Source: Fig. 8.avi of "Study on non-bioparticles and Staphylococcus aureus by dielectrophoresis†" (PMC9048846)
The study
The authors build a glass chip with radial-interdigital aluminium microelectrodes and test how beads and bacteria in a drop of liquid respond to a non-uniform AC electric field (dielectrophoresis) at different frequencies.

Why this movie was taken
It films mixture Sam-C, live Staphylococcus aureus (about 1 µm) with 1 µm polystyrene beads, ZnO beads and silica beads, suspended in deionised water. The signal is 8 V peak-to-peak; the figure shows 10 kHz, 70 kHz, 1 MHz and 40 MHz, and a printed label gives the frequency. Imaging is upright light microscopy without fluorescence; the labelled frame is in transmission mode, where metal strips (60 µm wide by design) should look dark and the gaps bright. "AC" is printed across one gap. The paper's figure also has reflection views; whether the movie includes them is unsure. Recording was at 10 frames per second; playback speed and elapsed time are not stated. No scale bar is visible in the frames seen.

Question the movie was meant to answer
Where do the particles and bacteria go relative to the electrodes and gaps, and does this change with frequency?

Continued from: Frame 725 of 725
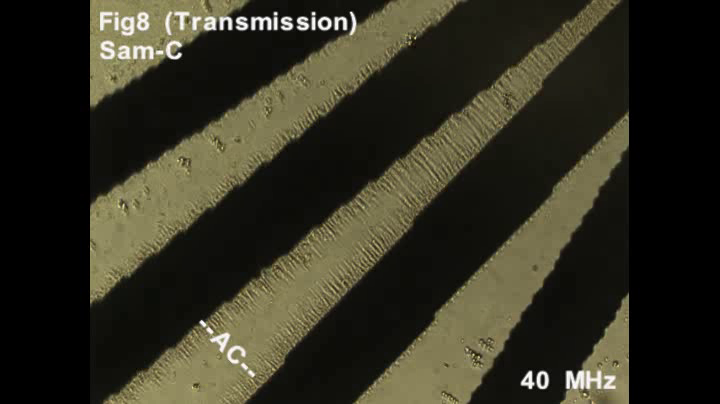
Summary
*S. aureus* cannot swim, so the field and the liquid move it. An AC field polarises its charged wall, insulating membrane and conducting cytoplasm, and the cell moves toward or away from strong field depending on how it compares with the water. The suspension begins scattered (frame 1). At 13 kHz, particles leave the gaps and form shifting tufts on the marked gap's edges (frames 93–281), while reflection shows broad mid-electrode bands, probably swept there by AC electro-osmosis (283–299). A new run starts unsorted at 301. By 393, at 70 kHz, fine particles form pearl chains along the field, which lengthen by 485, while coarse aggregates visit the narrow tip and partly leave again (321–351, 431–527). As the 1 MHz label appears, the coarse aggregate leaves and the chains hold (577–669). Reflection shows sparser mid-electrode bands (675–685). Under the 40 MHz label, chains persist but bundle more thickly (699–725). Frame numbers are given because playback speed, and so elapsed time, is unknown.

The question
Partly answered. Location changes with frequency: at 13 kHz particles occupy patchy edge tufts and mid-electrode bands (frames 281, 283); at 70 kHz fine particles chain from the edges into the marked gap, with coarse material passing in and out (393, 485, 521); at 1 MHz that gap is largely cleared of coarse material while chains remain (669); at 40 MHz chains still hold, with most visible coarse clusters in adjacent gaps (725). The chains are probably rich in *S. aureus*: in the authors' companion films, live cells alone form the same fringe at 70 kHz and keep it at 40 MHz, while dead cells lose theirs after 10 MHz is shown. Within this mixture, though, nothing distinguishes cells from 1 µm beads, and the companion films of two other mixtures are reflection views in which the gaps are dark. The 70 kHz–40 MHz sequence appears to be one run, so earlier capture and adhesion confound later positions. Opaque metal hides crossings, and this movie shows no field-off control.

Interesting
1. Fine chains persist at 40 MHz (frames 699–725). Intact, ion-rich cytoplasm probably sustains the attraction, since dead cells in the companion film release at a lower frequency; adhesion could still contribute. Moderate to high confidence. Label the cells fluorescently, start fresh drops at 40 MHz, add dead cells to the same bead mixture, film beads alone in transmission, and switch the field off.

2. Even chains become thicker bundles with a wider clear centre by 725. Sideways merging, or a weakening pull as cytoplasmic polarisation lags, could explain this; chains of live cells alone also retreat at 40 MHz. Moderate confidence, because image softening exaggerates it. Track chains at constant measured electrode voltage while stepping frequency up and down.

3. Coarse grains line up across the gaps, in the marked gap at 70 kHz and in the adjacent gaps later, yet repeatedly move out of the strong-field gap (341–351, 515–527, 577–613). The first two exits come before the 1 MHz label, so flow may matter as much as negative dielectrophoresis. They may be beads, but *S. aureus* naturally forms clumps, and mixed cell–bead aggregates could behave unlike single cells. The exits are fairly certain, the composition and cause unknown. Stain cells, compare sonicated with unsonicated cultures, and film each bead type separately with and without bacteria, using tracers to show flow.

